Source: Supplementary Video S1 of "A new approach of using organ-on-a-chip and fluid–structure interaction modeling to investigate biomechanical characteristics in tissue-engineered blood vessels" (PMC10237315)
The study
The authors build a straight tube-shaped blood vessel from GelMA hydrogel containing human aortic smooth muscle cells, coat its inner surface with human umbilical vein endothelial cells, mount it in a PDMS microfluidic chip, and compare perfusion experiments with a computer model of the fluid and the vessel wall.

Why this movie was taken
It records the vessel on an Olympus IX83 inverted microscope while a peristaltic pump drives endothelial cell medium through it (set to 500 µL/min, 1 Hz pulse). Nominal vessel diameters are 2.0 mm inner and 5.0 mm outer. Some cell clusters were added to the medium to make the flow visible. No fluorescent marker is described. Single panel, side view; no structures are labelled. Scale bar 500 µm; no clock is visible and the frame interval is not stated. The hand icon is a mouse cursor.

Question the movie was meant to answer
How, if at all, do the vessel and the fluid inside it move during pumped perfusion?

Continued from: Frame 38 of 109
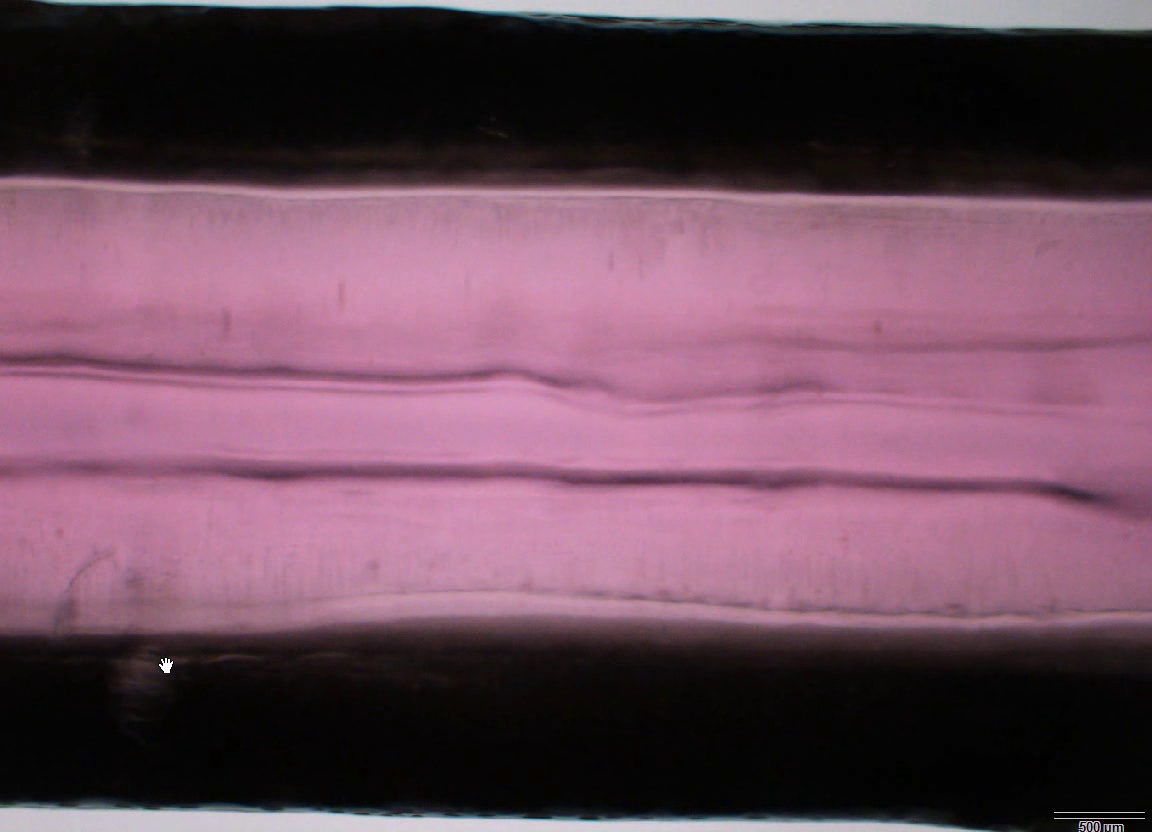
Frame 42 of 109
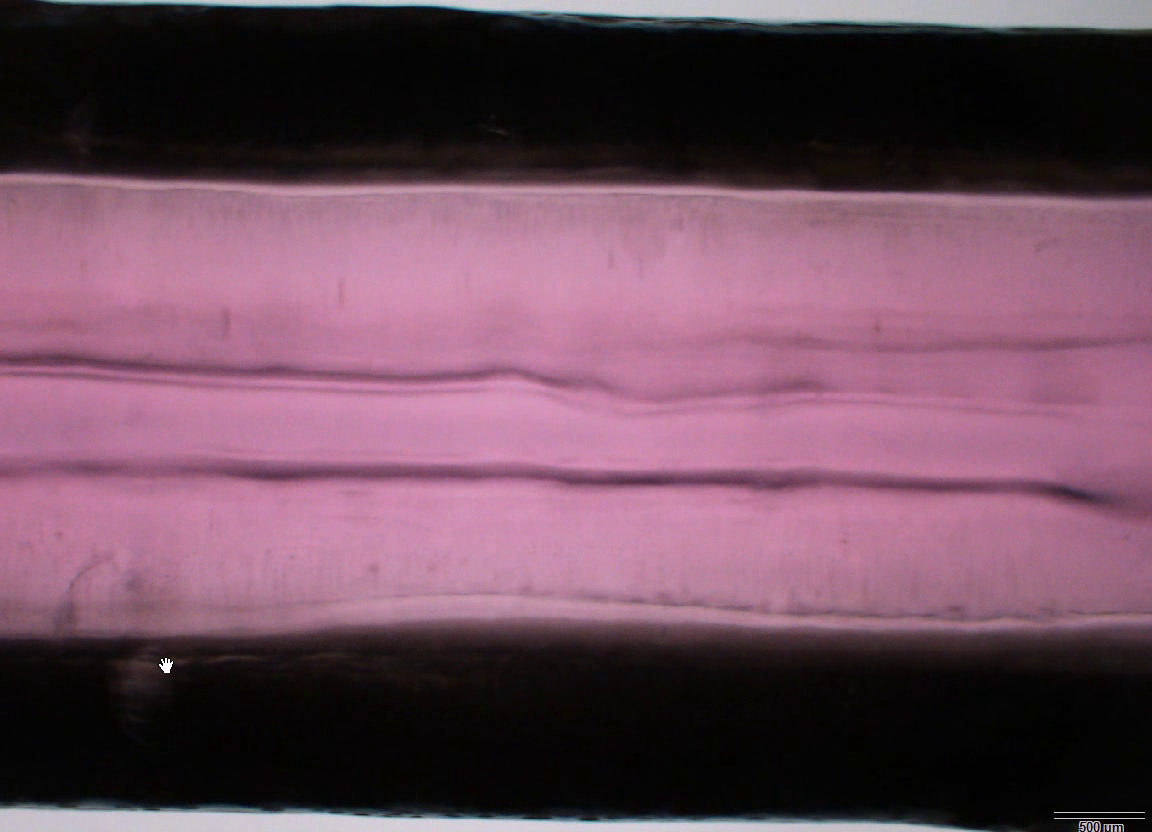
The vessel first finishes its recoil and then distends again, so the wall has now widened, recoiled and widened a second time. At frame 39 the bore narrows by a further 25 µm, back to its resting width, which shows that the frame 36 recoil was only part of the unloading. From frame 40 both luminal borders, with the lower bulge and its specks, move outward and restore about 52 µm, or 2.2%, by frame 42. The ridge nearest the axis holds, excluding chip drift, and the outer edges follow by about a third.

Luminal pressure probably dips briefly and then climbs with the next pump stroke, passively unloading and re-stretching the GelMA with its smooth muscle and endothelial cells.

The fluid reverses too. The faint texture moves backward along the lumen by roughly 0.1 mm as the bore reaches its minimum and reopens. A brief backflow as a pump roller releases the tubing is a likely cause, but pressure was not recorded here.

The two widenings begin 36 frames apart. At 30 frames per second, a guess, that would be about 1.2 seconds, close to the 1 Hz drive, but one interval cannot establish a period.

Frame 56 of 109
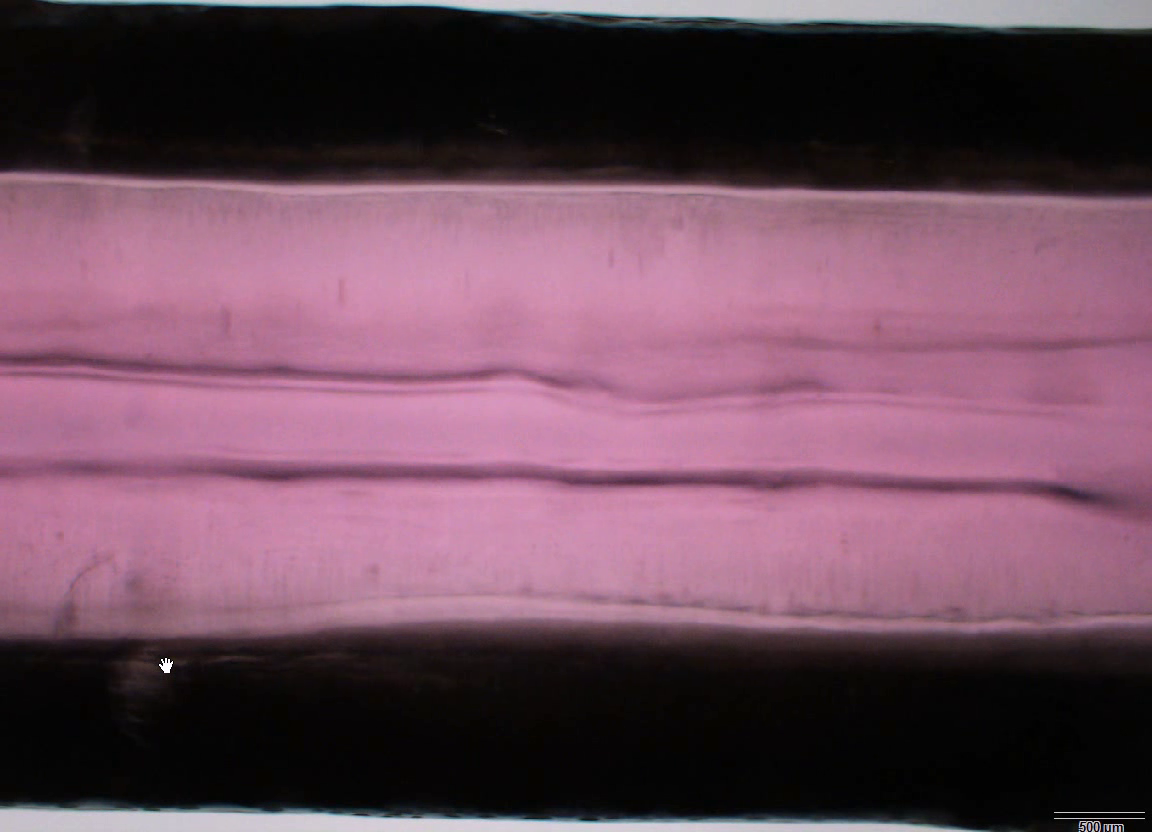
The vessel distends a little further and then eases, so luminal pressure probably peaks and begins to fall. The bore gains another 17 µm to its maximum near frames 48 and 49, about 3% above rest, then loses about 7 µm by frame 56. The same overshoot and slow easing followed the first widening, which makes it part of the pressure waveform and not measurement noise. Creep of the GelMA under load would widen the bore, so draining medium is the simpler cause of the easing.

The faint texture in the lumen moves forward again, by roughly 0.12 mm over this interval, mostly after frame 48. Forward drift while the bore slowly narrows fits medium leaving the vessel downstream.

The wide phase dominates and the narrow phase lasts only a few frames: the vessel is held open for most of the cycle and briefly unloaded, perhaps when a peristaltic roller leaves the tubing. The first wide phase lasted about 32 frames, so another recoil should come near frame 72. The smooth muscle and endothelial cells stay passively stretched by 2 to 3%.

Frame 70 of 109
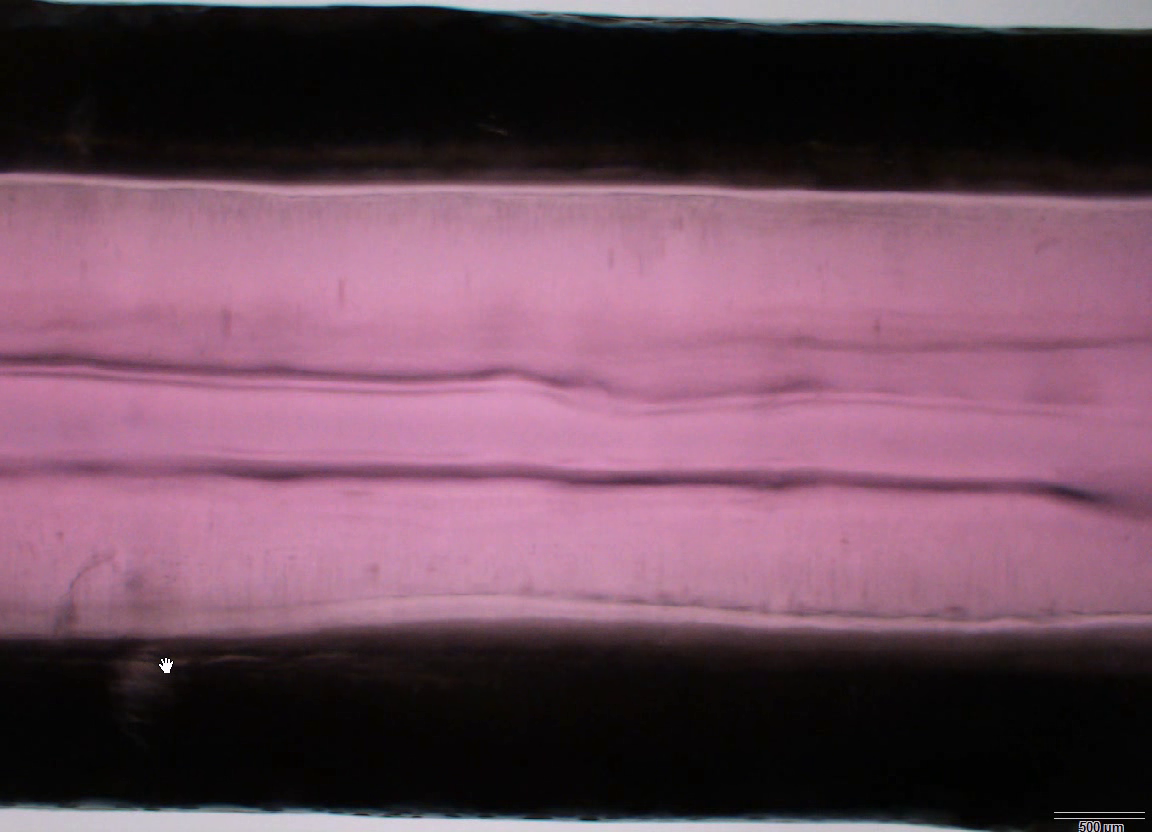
The vessel stays distended through frame 70 while its bore eases by about 6 µm more, so luminal pressure is probably drifting down from its peak. The easing is small and slows, and both luminal borders share it, as in the first cycle. It is far smaller than the recoil of about 57 µm that ended the previous wide phase.

The first wide phase lasted about 32 frames from its onset, and this one began near frame 40, so a matching recoil would be due within the next couple of frames.

The GelMA shows no outward creep, which keeps a passive, mainly elastic wall as the simplest reading and gives no sign of smooth muscle contraction. The faint texture in the lumen continues forward by roughly 0.13 mm, while the sharper specks stay anchored to the wall. The medium is therefore moving, although this drift is much slower than the mid-stream flow I would expect if playback is near real time.

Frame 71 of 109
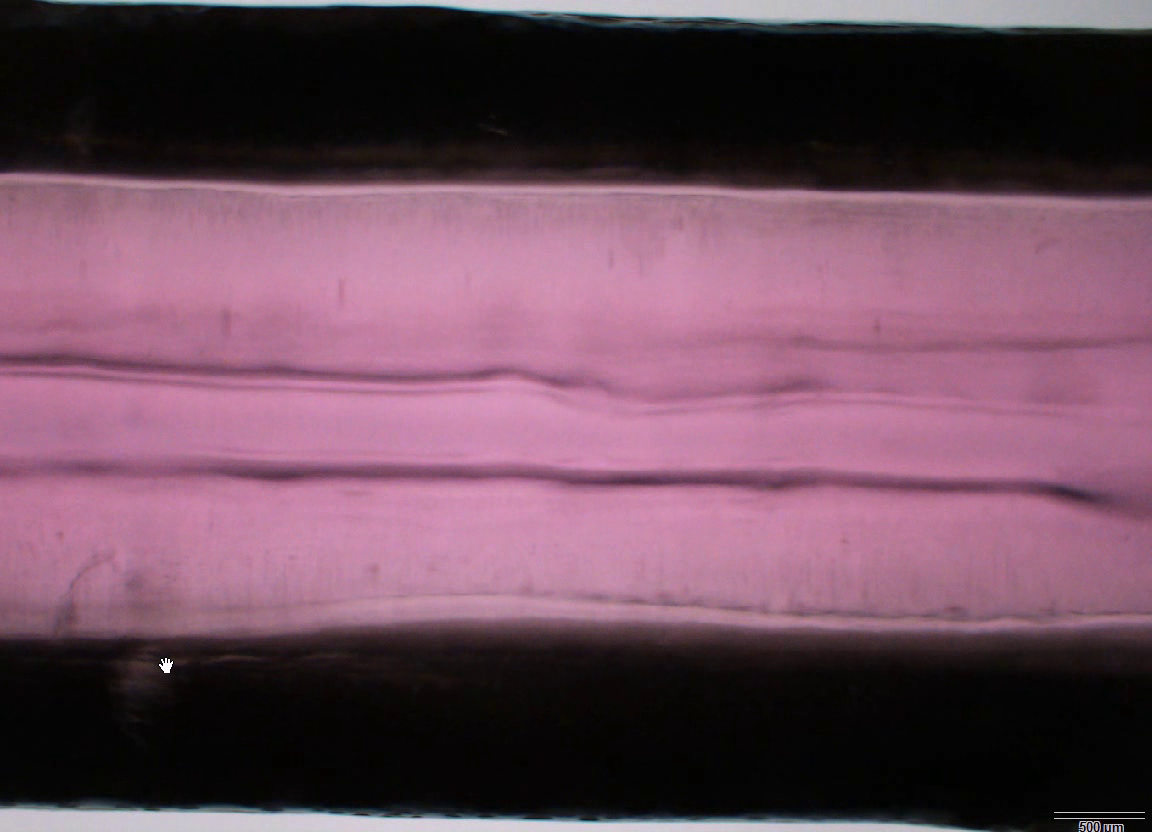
The vessel stays distended across this single frame step, so luminal pressure has probably not yet dropped. Both luminal borders, the lower bulge with its attached specks, and the mid-lumen ridges hold to within about 1 µm, whereas the recoil at frame 36 moved each border about 15 µm in one step.

This wide phase has now lasted about 32 frames since widening began near frame 40, the same as the first. A recoil in the next frame or two would fit a regular cycle; a much longer hold would count against one. The GelMA wall and its smooth muscle and endothelial cells remain under the same small, passive stretch. Nothing new can be said about the fluid over one step, since this may be a repeated picture.

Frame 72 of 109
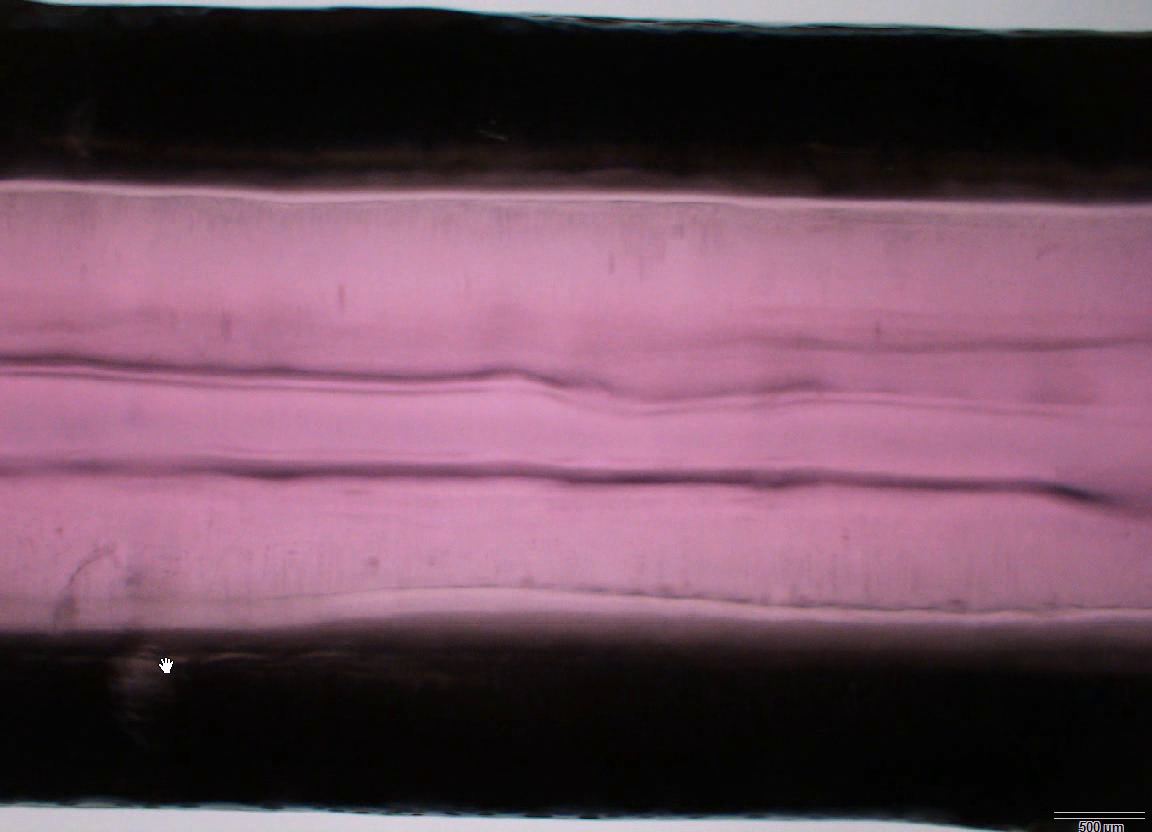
The vessel recoils again in one step: luminal pressure has probably dropped, letting the GelMA network return its stored elastic energy. Each luminal border, including the lower bulge and its attached specks, moves inward by roughly 32 to 35 µm, narrowing the bore by about 67 µm, or 2.8%. The previous recoil covered a similar range but was caught in two pictures, at frames 36 and 39, whereas this one falls between two. The bore ends slightly narrower than in the opening frames.

Specks midway between axis and border move inward less, and the mid-lumen ridges barely move. That gradient fits specks and ridges attached to the near or far surface of a tube shrinking radially, and it excludes chip drift. The outer edges follow by about 11 to 12 µm, a third of the luminal displacement. Smooth muscle and endothelial cells would be passively unloaded.

This recoil comes 36 frames after the last, so recoil timed by the pump is now the best reading, although 1 Hz cannot be confirmed without a clock.

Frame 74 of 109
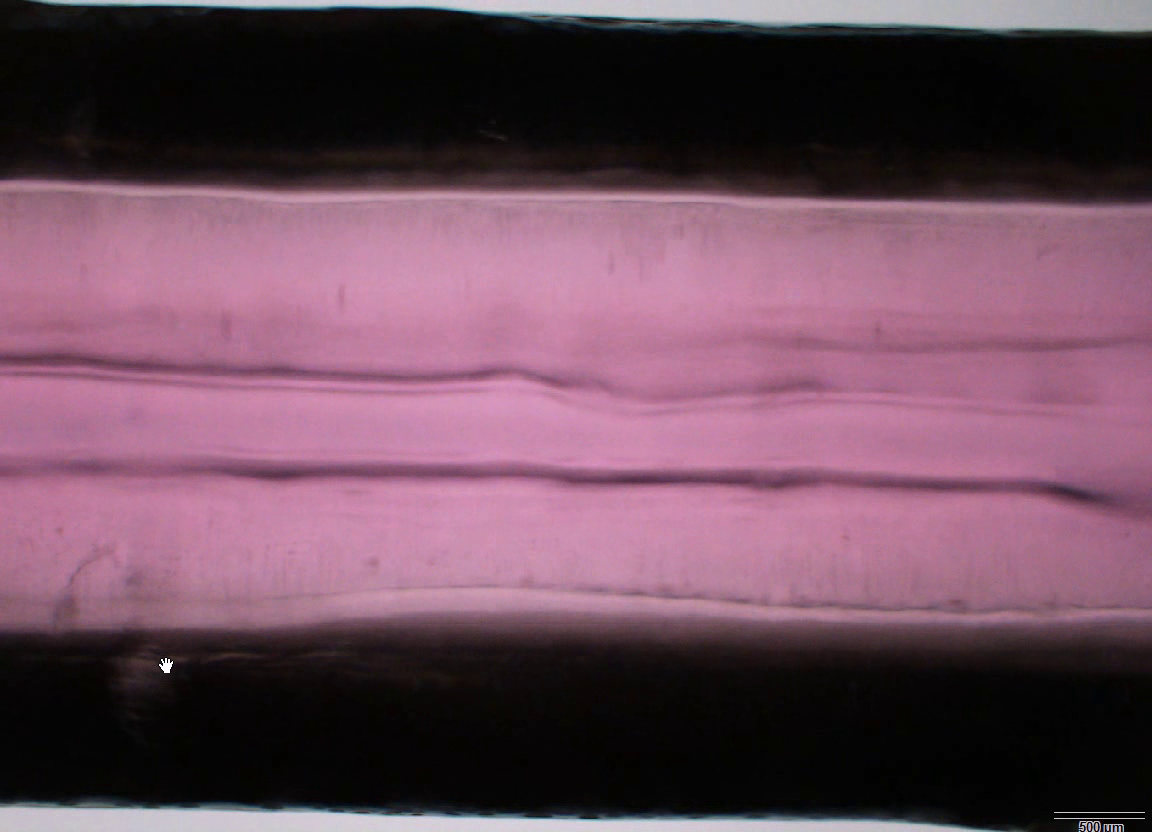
The vessel stays in its unloaded, narrower state, with both luminal borders, the lower bulge and its specks, and the specks midway to the axis holding to within about 1 µm. These frames again look like one captured picture repeated, as after frame 36, so they cannot show whether the GelMA overshoots, rebounds or creeps inward after unloading.

The bore is at the narrowest seen so far, about 10 µm below the opening frames, so luminal pressure is probably at or near its minimum. Passive unloading remains simpler than smooth muscle shortening, because a single fast drop is unlike slow active narrowing. If the cycle repeats every 36 frames or so, widening should resume near frame 76; a much later start would count against a regular pump drive. The drift of the faint texture cannot be judged across a repeated picture.

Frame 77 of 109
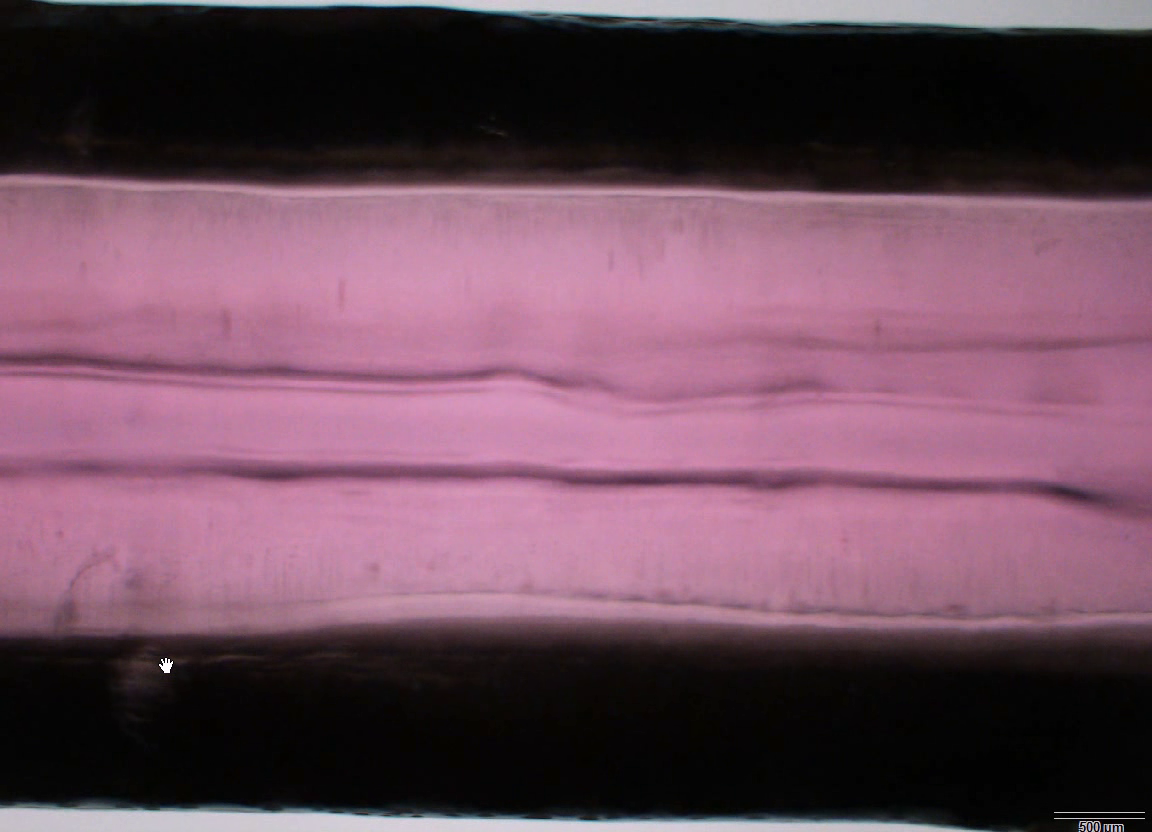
The vessel distends again, close to when a 36-frame cycle predicted, so the wall is passively pulsing with a repeated pressure waveform, most likely the pump's. Each luminal border, with the lower bulge and its attached specks, moves outward by about 25 µm, widening the bore by about 50 µm, or 2.1%, and recovering roughly three quarters of the frame 72 recoil. Specks midway to the axis move less and the mid-lumen ridges barely at all, again as expected for radial expansion.

The widening comes in two equal increments, at frames 75 and 77, slower than the recoil. Probably pressure falls abruptly when a roller releases the tubing, then rebuilds as medium refills the line. The outer edges shift by about 8 to 9 µm, a third of the luminal displacement, so the smooth muscle and endothelial cells nearest the lumen take most of the stretch.

The faint texture now lies roughly 0.1 mm behind its place before the recoil, repeating the reversal seen at the last refill. The medium therefore appears to step back briefly each cycle around the pressure minimum.

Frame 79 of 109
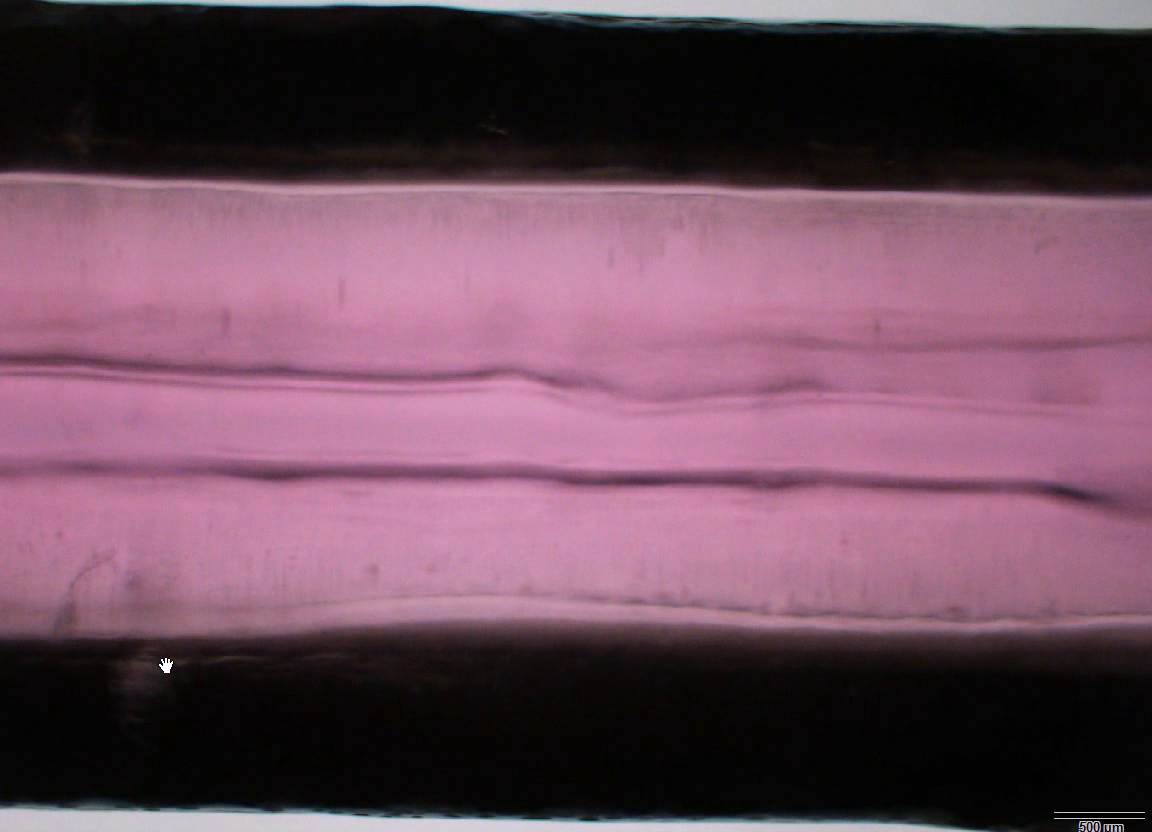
The vessel distends a little further, so luminal pressure is probably still rising toward its upper level. The bore does not change up to frame 78, then each luminal border moves outward by about 10 to 13 µm in the next step, the lower bulge included, adding about 23 µm, or 1%. Specks nearer the axis shift less and the mid-lumen ridges hold, which again points to radial expansion rather than chip drift.

The wall has now regained all of the frame 72 recoil and stands slightly wider than just before it. The rise through frames 75, 77 and 79 matches the staged widening of the first two cycles. The recording delivers new pictures only every two frames or so, so a smooth rise would look stepped, and staged pumping need not be invoked. The smooth muscle and endothelial cells near the lumen take this extra stretch passively. The faint texture shows no clear axial motion in this short interval.

